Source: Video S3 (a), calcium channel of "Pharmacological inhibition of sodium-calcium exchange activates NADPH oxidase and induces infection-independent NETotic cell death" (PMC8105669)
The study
The authors isolate neutrophils from the blood of healthy volunteers, treat them with amiloride and related drugs, and study ion levels inside the cells and the release of neutrophil extracellular traps.

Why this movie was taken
It is the control for drug movies made the same way. Cells were loaded with Fura Red AM (calcium indicator, red; brighter red means lower calcium) and CoroNa Green AM (sodium indicator, not shown in this file). Nuclei are stained with Hoechst 33342 (blue). DMSO in culture medium was added gently through a tube at time 0. Single panel; one image every 20 s; printed clock in min:s, from 00:00 to 08:40. Scale bar 10 µm.

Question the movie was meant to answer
Does the calcium signal in the neutrophils change over the minutes after vehicle is added, and if so, when and in which cells?

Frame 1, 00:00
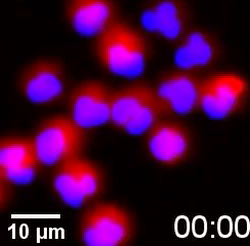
These are human blood neutrophils, short-lived phagocytes that can release their chromatin as extracellular traps. In resting neutrophils, membrane and store pumps are known to hold cytosolic calcium at roughly 50–100 nM. Receptor signalling can raise it quickly by releasing stores through IP3 and then opening store-operated channels, and sustained rises can promote trap formation, partly through the histone-modifying enzyme PAD4. Amiloride-type drugs can disturb this balance by blocking sodium-proton exchange and, for some analogs, sodium-calcium exchange. This movie, probably the vehicle control, asks whether DMSO and gentle fluid addition alone shift calcium; a rise should dim Fura Red.

At time 0 the cells look intact and unactivated with respect to trap release: about fourteen compact Hoechst-stained nuclei, several clearly lobed, show no swelling or spilled chromatin. Every cell holds Fura Red as a rounded body, but unevenly: about eight are bright, four intermediate, and two neighbours with well-lobed nuclei carry only about 40% of the brightest level. Those two are also weak in CoroNa Green in the companion sodium recording of the same cells, so poor dye loading or retention fits better than high calcium. Fura Red and CoroNa both sit over a micrometre to the same side of nearly every nucleus, mostly a fixed offset from Hoechst rather than shared cell polarity. The upper bright cell alone shows a much larger shift in Fura Red than in CoroNa, so it was probably moving between the exposures.

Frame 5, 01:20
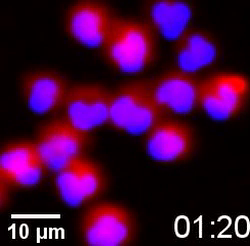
The population shows no synchronized calcium rise in the first 80 s: Fura Red stays within a few percent of its start in most cells. In the ionomycin movie from the same study, Fura Red halves within the first minute, so a large shared rise would have been visible here. A spike shorter than the 20 s sampling could still be missed.

What happens first is movement. The upper bright cell jumps about 4.7 µm between 00:00 and 00:20 and its upper-left neighbour about 3 µm in a similar direction; both move back over the next frames, while most other cells shift less than 1 µm. A push from the added fluid on loosely held cells is a likely cause, though fast crawling is possible. The bright cell's apparent cap at 00:00 lies on the side it is about to move toward and is absent from its CoroNa image, so it probably reflects motion between successive exposures rather than cytoplasm flowing around the nucleus. Nuclear lobes also rearrange, with chromatin compact.

The lower-left cell loses about 15% of its Fura Red at 01:00, but CoroNa falls as much and Hoechst blurs, which points to spreading or defocus rather than calcium. The left-central cell dims by 01:20 as it starts toward this neighbour; CoroNa falls too, but less, so shape change and a small calcium rise both remain possible. The two dark cells stay dark while their nuclei keep reshaping.

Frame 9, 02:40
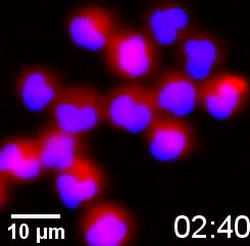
Most of these neutrophils still hold their calcium low and steady: brightly loaded cells keep strong Fura Red through 02:40, with no shared dimming after fluid addition. Spikes falling between images remain possible.

The left-central neutrophil is the exception to watch. Its nucleus moves almost 3 µm toward its lower-left neighbour, and a bridge of dye joins the two cells, so they probably come into contact. Its Fura Red reaches a low at 01:40–02:00, roughly 25% below 00:20, then partly recovers by 02:40. CoroNa in the same cell also falls but does not rebound, leaving the calcium dye about 10% low relative to it until 02:00. Spreading explains much of the loss; a small calcium rise during contact is possible, since adhering neutrophils are known to fire calcium transients in mouse (PMC11927589), but overlap with the neighbour makes this uncertain.

The lower-left cell's blurred lobes gather by 02:40 while its Fura Red stays weak. CoroNa is equally weak there, so thinning, defocus or dye loss explains it better than calcium.

The rightmost and bottom cells barely move, so this is not stage drift. The far-left nucleus narrows by 02:00, then widens again, showing reversible deformation. In the upper bright cell the nucleus shifts within a rounded cell body whose total Fura Red is unchanged. Both dark cells still reshape, and no chromatin spills.

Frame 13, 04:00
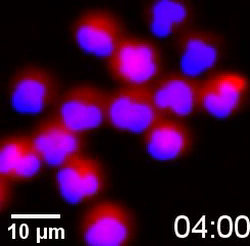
These neutrophils still show no shared calcium rise by four minutes: Fura Red stays strong in most of the bright cells. The nearly stationary rightmost and bottom cells, where shape confounds the signal least, change by only about 5%. Spikes between images remain possible.

The upper-left cell shows why an apparent cap is weak evidence. Its Fura Red seems to broaden to one side at 03:20, covers the nucleus at 03:40, then lies beside it again by 04:00 as the cell shifts about 2 µm toward its bright neighbour. Its whole-cell Fura Red hardly changes and tracks CoroNa, so the cell body and nucleus are shifting against each other, partly between exposures, with no sign of a calcium rise.

The lower-left cell's nucleus blurs again and its Fura Red falls to a minimum around 03:00–03:20, then both recover by 04:00. CoroNa dips at the same time and at least as deeply by 03:20, so reversible thinning or defocus explains this better than calcium or progressive dye loss.

The left-central cell moves back about 1 µm from that neighbour, suggesting wandering rather than directed migration. A notch opens in the right-central nucleus as its lobes rearrange, while chromatin stays compact. Both dark cells remain dark and mobile.

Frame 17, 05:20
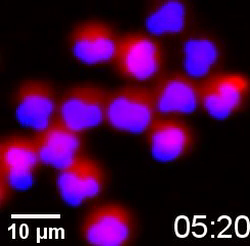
Most of these neutrophils still hold calcium low, with no shared Fura Red dimming past five minutes. The rightmost and bottom cells remain steady, though spikes between images could be missed.

The far-left cell becomes more motile, moving about 3.5 µm toward the cells below it, with the largest step between 05:00 and 05:20. The Fura Red beside its nucleus shrinks at 04:20–05:00 as the nucleus becomes centred in the cell body, then reappears behind the direction of travel. Whole-cell Fura Red stays within a few percent and CoroNa shows the same geometry, so the nucleus is moving relative to the cytoplasm, with no sign of a calcium rise. The upper-left cell's cap similarly shrinks at 05:00 and returns.

The bright cell at the left edge shifts inward and its two lobes swing from side by side to stacked. By 05:20 Fura Red surrounds one lobe while the other lies almost bare. CoroNa is missing from that lobe too, so it has probably been pushed into a thin cell end by actomyosin contraction rather than reporting local calcium. Both dark cells keep reshaping, and chromatin stays compact.

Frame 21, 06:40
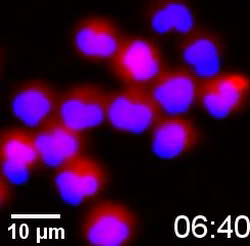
One neutrophil now shows the first clear candidate for a calcium event. The bright cell below the right-central one loses about 12–15% of its Fura Red between 06:20 and 06:40. The loss is across the whole cell body, not a shift to one flank, and CoroNa in the same cell is unchanged, so thinning, defocus or cytoplasm moving aside explains it poorly. A modest calcium rise is the simplest reading, perhaps from stores; this single image cannot show whether it persists.

The rest of the population shows no shared rise: the rightmost and bottom cells keep nearly steady Fura Red, and the upper bright cell stays bright as its nucleus shifts within the cell body. Spikes between images could still be missed.

The left-edge cell strengthens the shape explanation for local bare patches. Its lower lobe is covered by Fura Red at 05:40, then bare again by 06:00 and at 06:40, while whole-cell Fura Red hardly changes, so the lobe and cytoplasm are moving against each other. The far-left cell retreats about 1 µm from the cells below.

The right-central nucleus extends a lobe by 06:00, then rounds up, and both dark cells' nuclei bend and notch. Chromatin stays compact, so this is reversible deformation rather than trap release.

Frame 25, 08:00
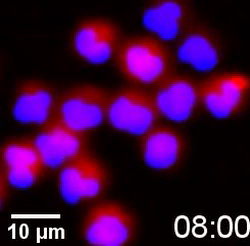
The cell below the right-central one recovers and then dims a second time, so its calcium probably rises in brief pulses. Fura Red returns most of the way by 07:00 and holds through 07:40, then drops again by about 12–15% at 08:00. CoroNa in the same cell stays nearly level, as it did at 06:40, so dye moving aside or defocus does not explain the two dips. They fall 80 s apart, each at one sampled time. Adherent mouse neutrophils are known to fire spontaneous, phospholipase-C-dependent calcium transients (PMC11927589), which would fit without any drug. The cell also moves about 2.5 µm away from its neighbour, mostly between the two dips; whether calcium drives that movement is a guess.

No other cell follows it: Fura Red stays nearly steady in the rightmost and bottom cells, and the upper bright cell remains bright. In the left-edge cell, Fura Red covers the lower lobe at 07:00 and leaves it barer by 08:00, again without a matching whole-cell loss, which fits the nucleus shifting in the cell body.

The right-central nucleus spreads into three lobes at 07:00–07:40, then compacts again, and the upper-left nucleus bends, probably under actomyosin forces. Both dark cells move 1–2 µm and reshape without brightening. Chromatin stays compact, with no sign of trap release.

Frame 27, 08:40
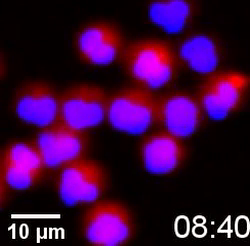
These neutrophils reach the end of the movie, at 08:40, without a shared or sustained calcium rise. The cell below the right-central one regains its Fura Red at 08:20 and 08:40, so its second dimming was also brief, as expected for a calcium pulse rather than dye loss. The bottom cell's Fura Red stays strong, and the rightmost cell keeps a bright tip although its lower lobe looks barer.

Movement continues, probably through actomyosin activity. The right-central cell travels about 3 µm toward the cell below it while its broad, lobed nucleus becomes a smooth oval, with little change in Fura Red. In the upper bright cell, Fura Red is mostly over the nucleus at 08:00 but lies along one flank by 08:40; in the upper-left cell the uncovered part shrinks. Whole-cell Fura Red is steady in both, so the nuclei and cell bodies are shifting rather than sharing a calcium response.

The dark cells remain dark and mobile, and chromatin stays compact. Across the whole movie Fura Red has drifted down by about 10%, and CoroNa slightly more, so bleaching or leakage is likelier than a slow calcium rise. If this is the vehicle control, DMSO and gentle fluid addition caused no detectable sustained rise here, but small changes or spikes between images remain possible.

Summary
Resting human neutrophils are known to keep cytosolic calcium low with membrane and store pumps; receptor signalling can raise it within seconds, which should dim Fura Red. From 00:00 to 08:40 these cells show no shared or sustained rise. One cell, below the right-central one, dims briefly at 06:40 and again at 08:00, probably two short calcium pulses. Two neighbours stay nearly dark throughout.

The cells also move and reshape. Just after fluid addition the upper bright cell jumps about 4.7 µm and its upper-left neighbour about 3 µm, then both move back, probably pushed by flow. Later movement is individual and probably actomyosin-driven: the left-central cell moves almost 3 µm toward a neighbour by 02:40 and then partly returns, the far-left cell moves about 3.5 µm by 05:20, and the right-central cell about 3 µm between 08:00 and 08:40. The rightmost and bottom cells barely move. Most Fura Red caps and bare lobes come from a fixed offset between dyes, nuclei shifting inside rounded cells, and motion between exposures; whole-cell Fura Red hardly changes with them. Chromatin stays compact, so trap release is not seen.

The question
The movie answers largely: no synchronized or lasting calcium change follows fluid addition. In the ionomycin movie from the same study Fura Red halves within a minute, so a large rise would have been visible. The slow decline of about 10% here is matched or exceeded by CoroNa in the companion recording of the same cells, which favours bleaching or leakage. The nearly stationary bottom cell is the clearest steady example.

Two cells need separate treatment. Below the right-central one, Fura Red falls 12–15% at 06:40 and 08:00 and largely recovers within 20–40 s, while CoroNa holds nearly level; a calcium rise is the best explanation, though it is not calibrated. The left-central cell may have a smaller rise at 01:20–02:00, confounded by spreading and overlap. The lower-left cell's dimming from 01:00 and at 03:00–03:20 also appears in CoroNa, so it is probably thickness or focus. Spikes shorter than 20 s and calcium in the dark cells remain unresolved. The printed frames do not name the treatment.

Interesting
1. The repeated dimming in one cell, 80 s apart, resembles spontaneous calcium transients, known in adherent mouse neutrophils and dependent on phospholipase C (PMC11927589). I am fairly sure of the Fura Red change, moderately sure it is calcium, and unsure of its trigger. Test with ratiometric imaging every second and a phospholipase C inhibitor.

2. Two adjacent cells stay almost without Fura Red yet keep moving and reshaping. They are also weak in CoroNa, so poor loading or active dye export is likelier than nine minutes of high calcium; fairly sure. Test with probenecid during loading and a final ionomycin/EGTA calibration.

3. Nuclear lobes rearrange within minutes: the right-central nucleus is lobed at 00:00, triangular at 05:20 and oval at 08:40. Mature neutrophil nuclei are known to have very little lamin A/C (PMC6288403), so cortical forces may deform them easily. I am sure of the shape change, though rotation contributes; unsure of the force. Test with 3D imaging and actin or myosin inhibitors.

